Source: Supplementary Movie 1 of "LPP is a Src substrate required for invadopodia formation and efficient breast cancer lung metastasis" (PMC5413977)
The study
The authors study lipoma preferred partner (LPP), a zyxin-family protein that regulates cytoskeletal organization and cell motility, in ErbB2-expressing breast cancer cells. They reduce LPP with an shRNA, put back normal or mutant versions, and examine invasion and spread.

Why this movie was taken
It compares three versions of LPP in living tissue. NMuMG-ErbB2 mouse mammary cells carrying an LPP-targeting shRNA were injected intravenously into the chorioallantoic membrane (CAM) of ex ovo chick embryos. Green is eGFP-tagged LPP; grey is A647-lectin labelling the luminal surface of the endothelium. Columns, left to right: WT (wild-type LPP), LIM (mLIM1, mutated LIM1 domain), ABD (ΔABD, α-actinin-binding domain deleted). Top row 2D views, bottom row 3D views. Red arrows mark places of interest where cancer cell and vessel wall meet. 63x oil objective, one frame every 2 min, 3 h 18 min in total; the printed clock is h:min. Scale bar 20 µm.

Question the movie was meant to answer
Where is each LPP version in the cell over time, and how do the cell's shape and its position relative to the vessel wall behave with each version?

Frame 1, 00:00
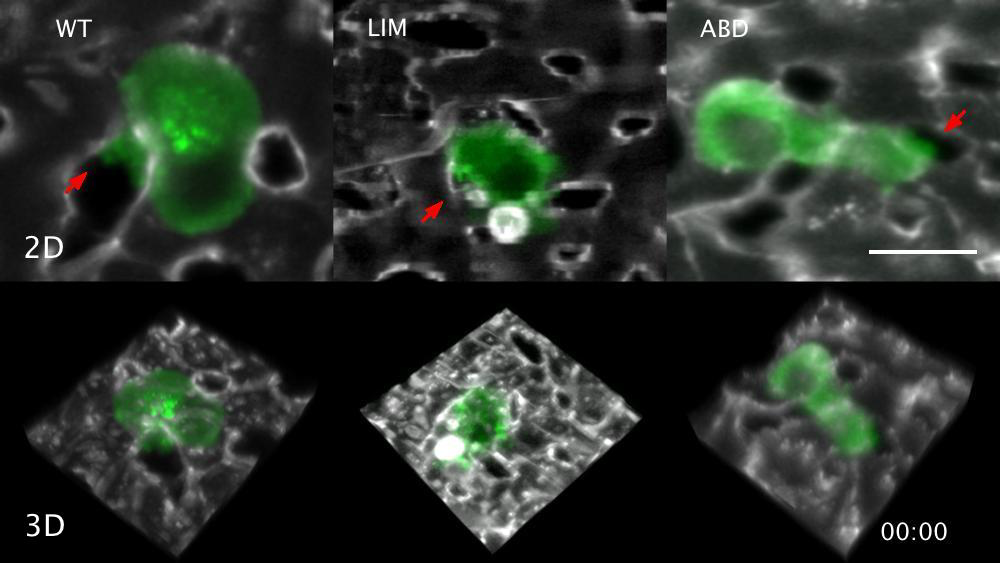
Circulating tumour cells that lodge in the chick CAM's capillary plexus must cross the endothelium to reach the stroma. In other work, they do this with actin-rich protrusions, including matrix-degrading invadopodia, that breach the wall before the cell body follows. LPP links adhesion sites to actin: its LIM domains help target it to adhesions, and its α-actinin-binding region couples it to the filament crosslinker. The experiment asks which connection these ErbB2 cells need once normal LPP is depleted.

All three cells begin lodged among the capillaries. Lectin outlines dark islands within hazier grey areas; the grey is probably lumen and the islands extravascular tissue, since lectin marks the luminal face. The wild-type cell is large and bilobed, and already sends a short LPP-containing protrusion past the lectin-lined boundary into an island, while bright LPP puncta cluster deeper in the cell body. The mLIM1 cell is compact and ragged-edged, with patchy LPP around a dim centre, probably the nucleus, and no clear protrusion at the arrow. The ΔABD profile is stretched between islands, two lobes joined by a neck (one deformed cell or two touching), with mostly diffuse LPP and one end at an island's edge. One frame cannot show whether these contacts are advancing, or whether the puncta are adhesions, invadopodia or vesicles.

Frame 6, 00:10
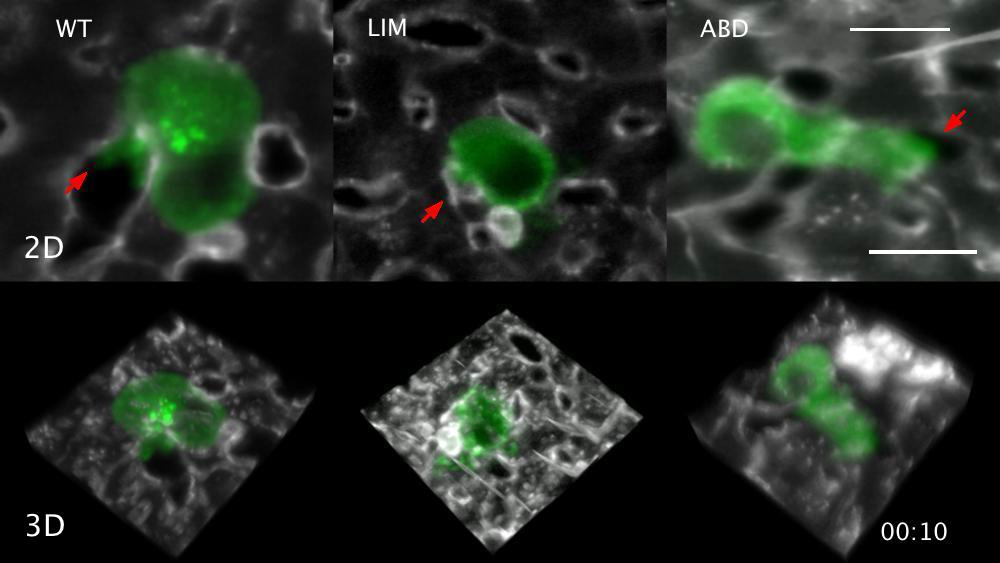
No cell body crosses the vessel wall in these ten minutes, but the wild-type cell is actively probing beyond it. Its LPP-containing protrusion gains no length in section, yet in 3D one prong of it reaches slightly farther along the extravascular island by 00:10, while the surrounding tissue stays put. This is probably a small real advance outside the sectioned plane. Its LPP puncta stay clustered in the cell body, and a round lectin-bright body, probably a host blood cell, settles against its lower lobe.

The mLIM1 cell now appears as a smooth oval, with LPP along its margin and around a dark, probably nuclear, centre. The vessel outlines changed with it, so a shift in focal plane explains this better than rounding up. The lectin-bright round body against it dims. No protrusion enters tissue at the arrow.

The ΔABD cell keeps its lobes, neck and diffuse LPP, with its tip still at the island's edge. The lectin-bright mass that appears in its 3D view is probably labelled material or blood cells rather than remodelled endothelium.

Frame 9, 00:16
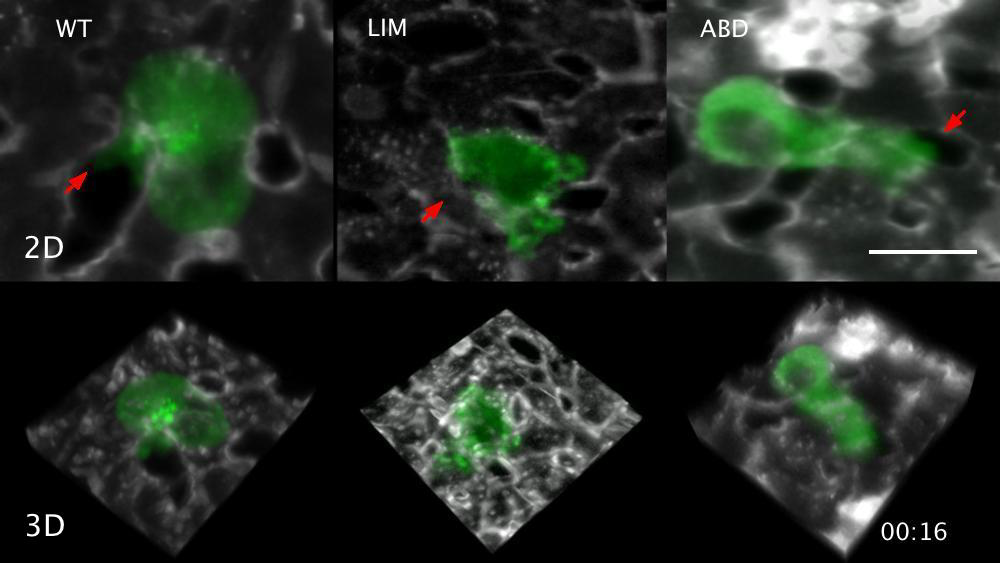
The wild-type cell keeps its LPP-containing protrusion in the extravascular island over these six minutes, consistent with a stable foothold, and no cell body crosses the wall. Its LPP puncta blur in section but remain bright in 3D near the base of the protrusion, so the cell probably moved slightly out of focus rather than dispersing its LPP.

The mLIM1 cell shows a ragged outline, with LPP-rimmed lobules on the side away from the arrow. The vessel outlines changed too, so part of this is depth, but the 3D view also shows the lobules more clearly, with one reaching a little farther from the body than at 00:10. They are probably blebs or short protrusions still extending rather than ones merely brought into focus. None enters tissue at the arrow. The round lectin-bright body that sat against this cell has gone from section, so the lower lobule may also have been partly hidden by it.

The ΔABD cell keeps its diffuse LPP, and its tip stays at the island's edge. The lectin-bright mass now appears in section as clustered rounded bodies beyond the cell, which suggests labelled cells, though their identity is unclear.

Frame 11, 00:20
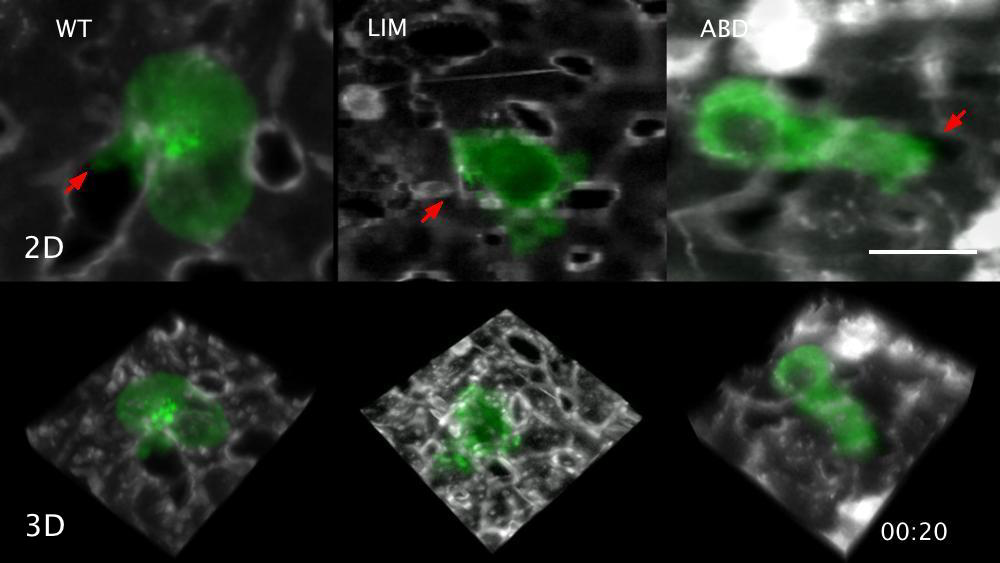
The wild-type cell keeps its foothold over these four minutes, and no cell visibly moves across the wall. The 3D views are the same images as at 00:16, because each volume is renewed only about every six minutes, so they cannot say whether shapes changed; the evidence here comes from the sections.

The wild-type LPP puncta come back into sharper focus near the base of the protrusion, supporting the view that they had blurred rather than dispersed. The protrusion still extends into the extravascular island without lengthening in section. A lasting LPP-rich cluster there would fit an adhesion or invadopodial site, but LPP signal alone cannot identify it. The round lectin-bright body beside its lower lobe is gone, as expected of a passing host cell.

The mLIM1 cell shows a dim oval, probably its nucleus, surrounded by brighter LPP, and its lobules look broader and less granular at this depth. It still sends nothing into tissue at the arrow. The ΔABD cell keeps mostly diffuse LPP, dimmer in the rounded lobe's probable nucleus, and its tip gains no ground at the island's edge. A small spur beside that tip persists.

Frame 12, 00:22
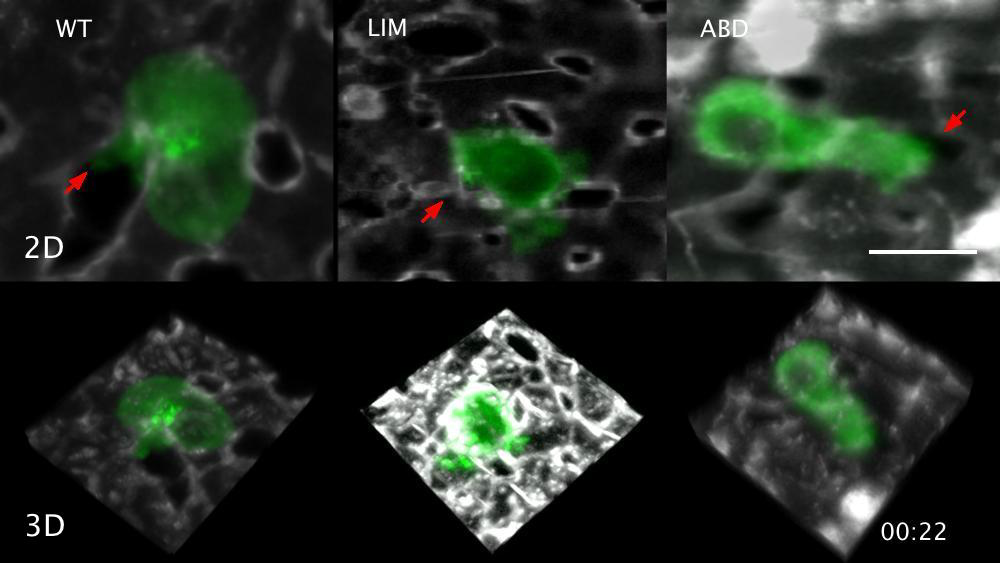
None of the three cells moves measurably across the vessel wall in these two minutes, so each version of LPP is still being seen in an arrested cell. The wild-type cell keeps its protrusion in the extravascular island and its LPP puncta clustered near the base. The cluster has therefore stayed in roughly the same place for 22 minutes, which fits a lasting adhesive or invadopodial site better than passing vesicles, though it proves neither.

The endothelium around the mLIM1 cell looks abruptly lectin-rich in 3D, but its section is almost unchanged, so this is a display change rather than vessel remodelling. The cell's lobules stand out on the side away from the arrow, reaching slightly farther than in the previous volume, and none enters tissue at the arrow itself.

The ΔABD cell keeps its two lobes, diffuse LPP and stationary tip. The lectin-bright mass beyond its rounded lobe drops out of the renewed 3D view; its ghost in section is a blend with the previous image, so these probable blood cells have most likely moved on.

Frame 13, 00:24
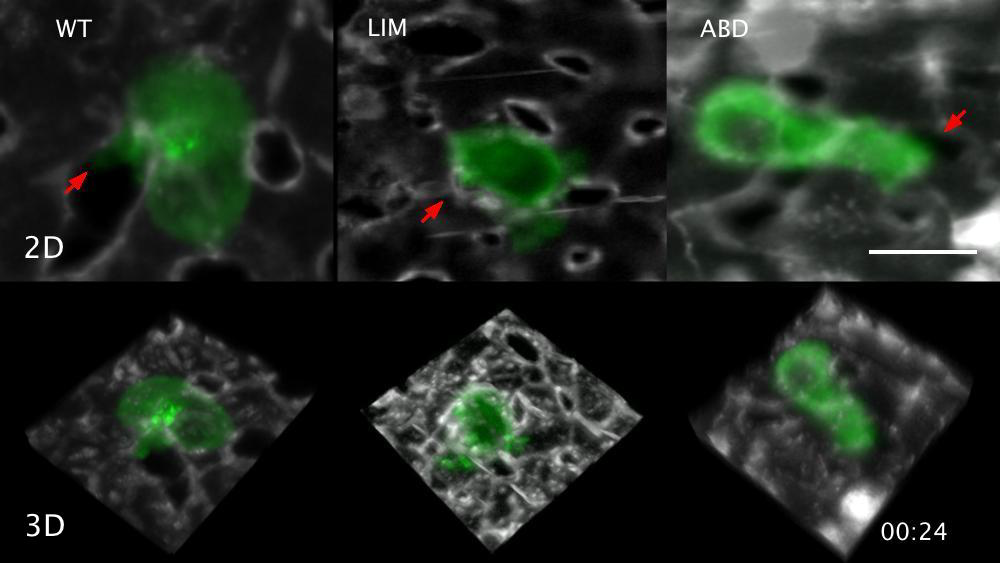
None of the three cells gains ground on the vessel wall over these two minutes. The wild-type cell keeps its protrusion in the extravascular island at the same length in section. Its LPP puncta look slightly weaker there; its 3D view is not renewed in this step, so whether that is focus or loss cannot be told from one image.

The endothelium around the mLIM1 cell returns to its earlier lectin brightness in 3D without changing shape, confirming that the surge at 00:22 was a display effect. A lectin-rich rim still hugs one side of the cell, probably endothelium pressed against it, or lectin bound to the cell's own surface. Its LPP-containing lobules fade in section yet keep their places in 3D, which points to a small depth shift rather than retraction. Nothing enters tissue at the arrow.

The ΔABD cell keeps its lobes, diffuse LPP and stalled tip. The lectin-bright mass beyond it continues to fade out of section, as expected for probable blood cells that have already left.

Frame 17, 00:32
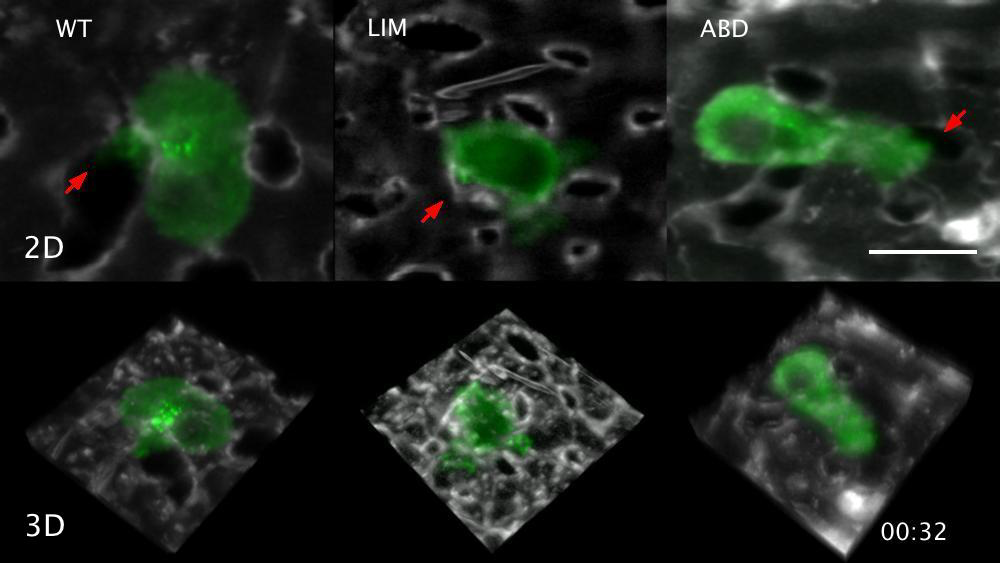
None of the three cell bodies crosses further in these eight minutes, so 32 minutes in, only the wild-type cell clearly holds a protrusion beyond the vessel boundary, about as long in section as before. Its LPP puncta sharpen into a short row of dots beside the base, with a fainter LPP concentration just inside the protrusion itself. That is expected if LPP is retained at a lasting site rather than carried away on vesicles.

The mLIM1 cell keeps its oval body and lectin-rich rim, with nothing entering tissue at the arrow. On the opposite side its LPP-containing lobule remains attached and tends to lengthen. A thin lectin-lined loop lies in the lumen beside the cell and differs from one scan to the next; it is probably a blood cell smeared by moving during the scan, so flow likely continues here.

The ΔABD cell's rounded lobe now tapers smoothly into a thinner, dimmer arm in section. Nearby vessel walls sharpen simultaneously and the 3D shape barely changes, so this is probably a new depth rather than contraction. The tip remains at the island's edge, and whether this is one cell or two stays open.

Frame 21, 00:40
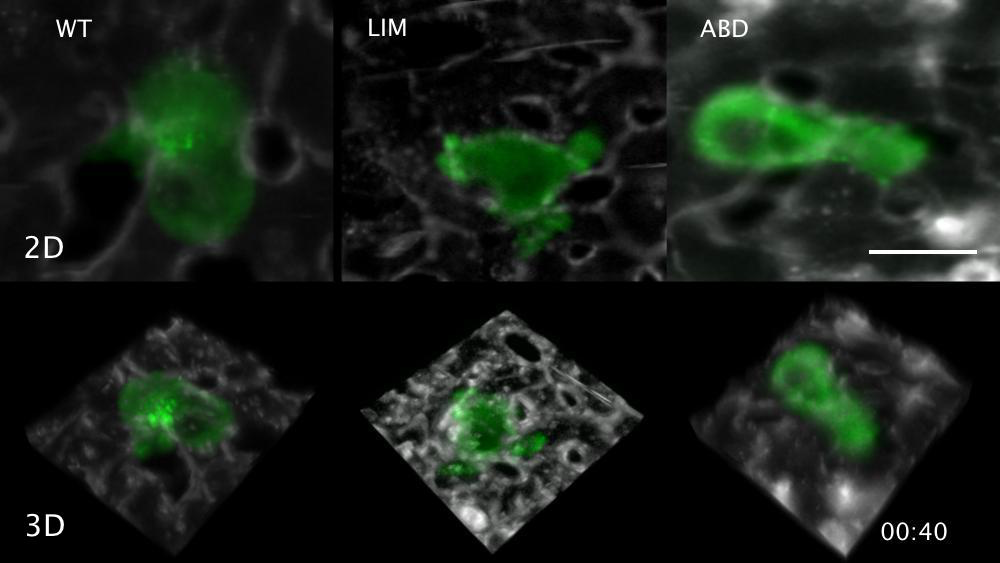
The wild-type cell now begins to extend its foothold. Its LPP-containing protrusion reaches farther along the edge of the extravascular island at 00:40, in section and in the renewed 3D view, so growth is more likely than a change of depth alone. The cell body has not followed, and the LPP puncta remain near the protrusion's base.

The mLIM1 cell is spreading too, but along the capillary rather than across its wall. By 00:38 its section is an angular body with LPP-rich lobed ends, roughly a third longer than at the start. Vessel outlines also change, so depth contributes, but in 3D the lobule on the far side has reached steadily farther from the body since 00:16 while the tissue beneath barely drifted. These lobules sit in the grey channels between islands, so the cell is probably moulding itself to the lumen. By 00:40 two lobules look more separate from the body in 3D; thin necks or shed fragments are both possible.

The ΔABD cell keeps its diffuse LPP, and its tip makes no clear entry into the neighbouring island.

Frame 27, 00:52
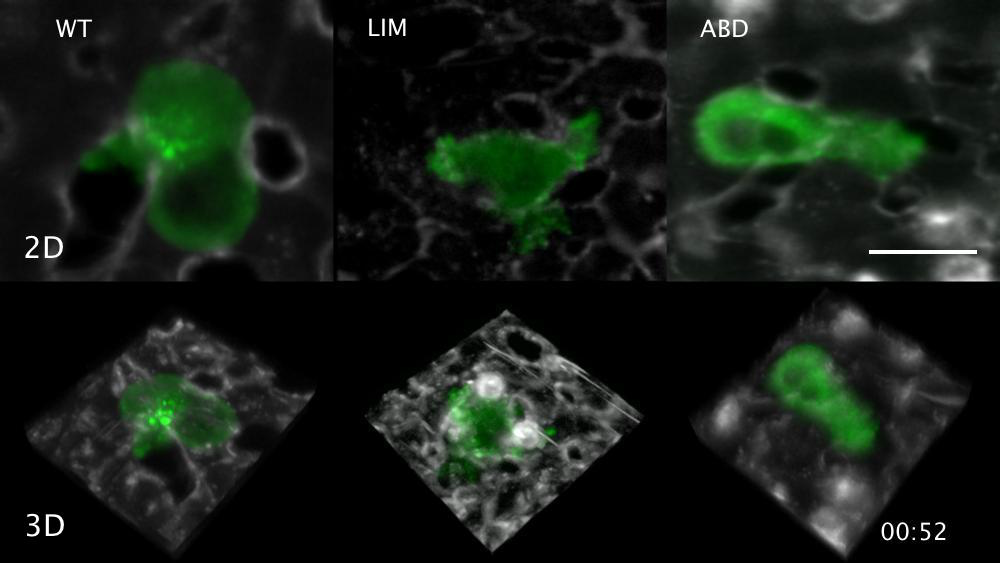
The wild-type cell extends its foothold while the endothelial edge at its base opens. The LPP-containing protrusion becomes brighter and now reaches about 13 µm from the old wall line, against about 9 µm at the start, with LPP concentrating toward its tip. The lectin edge that crossed its base, continuous at 00:44, fades from 00:50 while the wall beside it stays sharp, so the endothelium is probably parting around the protrusion, though a shift in depth could contribute. The LPP puncta look fewer and brighter, gathered in the cell body beside the base, and the body itself stays behind.

The mLIM1 cell keeps spreading between the islands. Its far lobule changes from a rounded bulb to a ragged, tapering extension still joined to the body and longer than before, which favours an attached protrusion over a shed fragment. Rounded lectin-bright bodies appear beside the cell in 3D from 00:46, probably labelled host cells or debris.

The ΔABD cell's diffuse LPP outlines two dim areas in its rounded lobe, perhaps a lobed nucleus or a nucleus plus a vacuole. Its tip and spur remain stalled.

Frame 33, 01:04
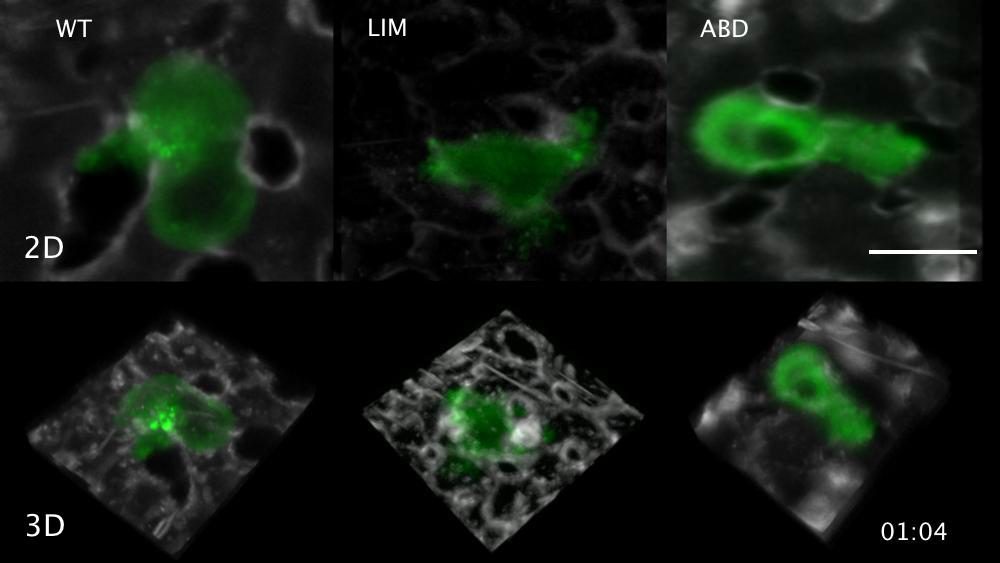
The wild-type cell keeps its lengthened foothold through these twelve minutes, and none of the three cell bodies crosses the wall. A distinct LPP concentration sits near the tip of the protrusion around 00:56 to 01:02, separate from the cluster at its base, and the lectin edge at the base stays faint. The base puncta weaken in section but stay bright and clustered in 3D. That cluster has now lasted about an hour, which favours retention at a structural site over passing cargo.

The mLIM1 cell stays wedged between islands with its far extension still attached beside a lectin-bright body. Its lower lobule breaks up into scattered LPP specks in section as the plane shifts, so retraction or fragmentation cannot be inferred. One of the two rounded lectin-bright bodies leaves the 3D view by 00:58, as expected if it was a loosely held host cell.

The ΔABD cell's waist looks narrower at 01:04, but the surrounding tissue shifts too, so depth may explain it. Of its two dim areas, the one nearer the waist now dominates, so the nucleus may be shifting or tilting toward the arm. Its LPP stays diffuse and its tip has not advanced.

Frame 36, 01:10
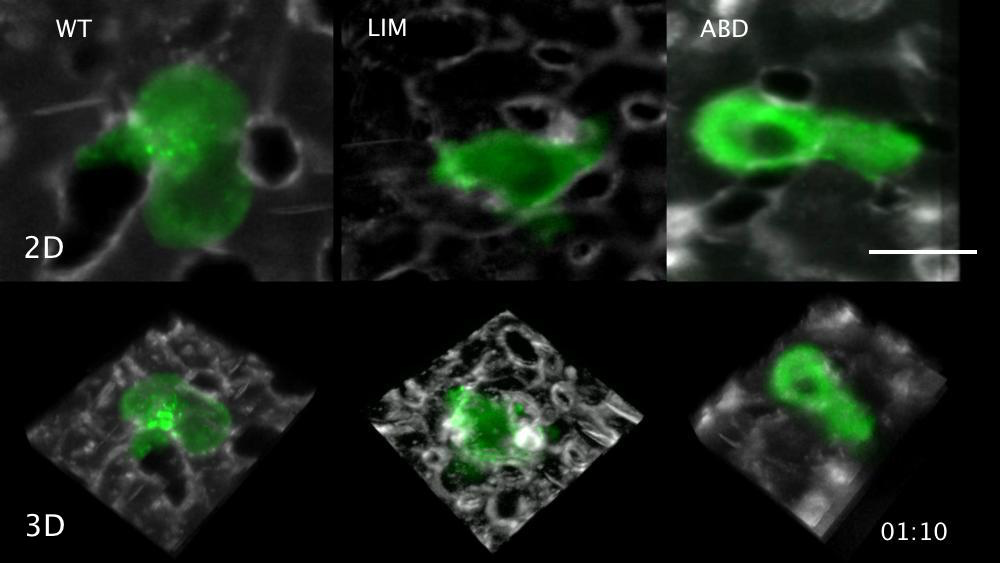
The three cells stay arrested through these six minutes, with no cell body crossing the vessel wall. The wild-type cell keeps its protrusion along the extravascular island at the same length. Its LPP puncta return as discrete dots beside the protrusion's base, so they had blurred rather than dissolved at 01:04.

The mLIM1 cell now shows a dim, probably nuclear oval, and a lectin-lined edge follows its lower flank, consistent with a cell pressed against endothelium from inside the lumen. The scattered specks below become a soft patch beyond that edge. It may connect to the body at another depth, so neither crossing nor shedding is established.

The ΔABD cell's LPP brightens, but lectin brightens too, so this is probably display scaling rather than LPP accumulation. Its two dim areas have resolved into a single dark one close to the waist, the likely nucleus, in section and in 3D. Relative to the first half hour it lies several micrometres nearer the arm, by movement or tilt. LPP stays diffuse and the tip stationary.

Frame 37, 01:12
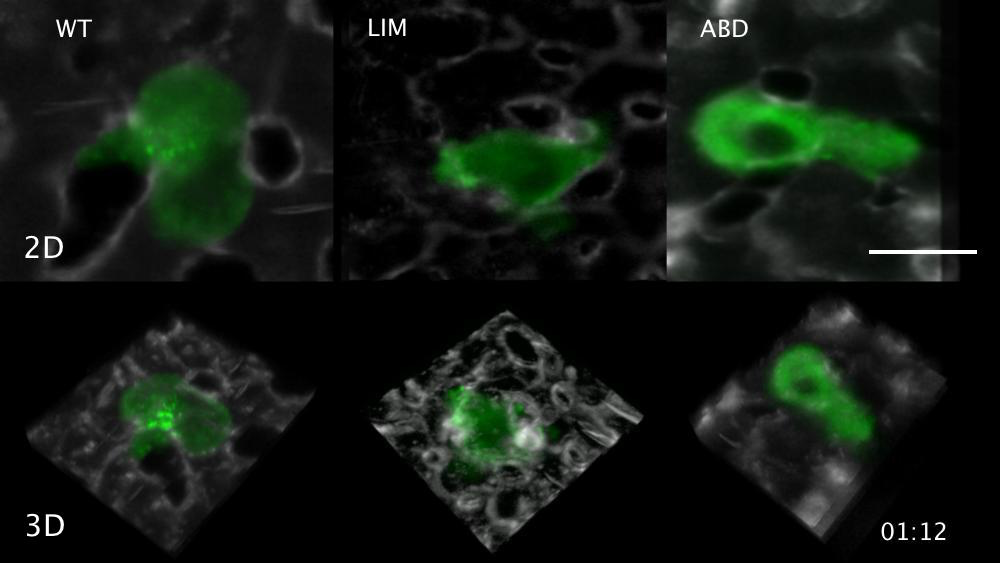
None of the three cells moves across the vessel wall in these two minutes. LPP and lectin dim together in all three panels, and the ΔABD cell's shape holds, which supports reading its brightening at 01:10 as display scaling rather than LPP accumulation. Its LPP remains diffuse around the dark, probably nuclear, area, and its tip and spur stay put.

A faint pale line follows the lower edge of the ΔABD cell's rounded lobe and curves up where the lobe meets the arm, in this frame and the last. It could be lectin-labelled endothelium pressed against the waist, or a boundary between two touching cells, so the one-or-two question stays open.

The wild-type cell keeps its protrusion and the row of LPP puncta at its base, still distinct despite the dimming. The mLIM1 cell stays wedged between islands, and the soft LPP patch beyond its lower edge fades without moving, so it shows neither crossing nor detachment.

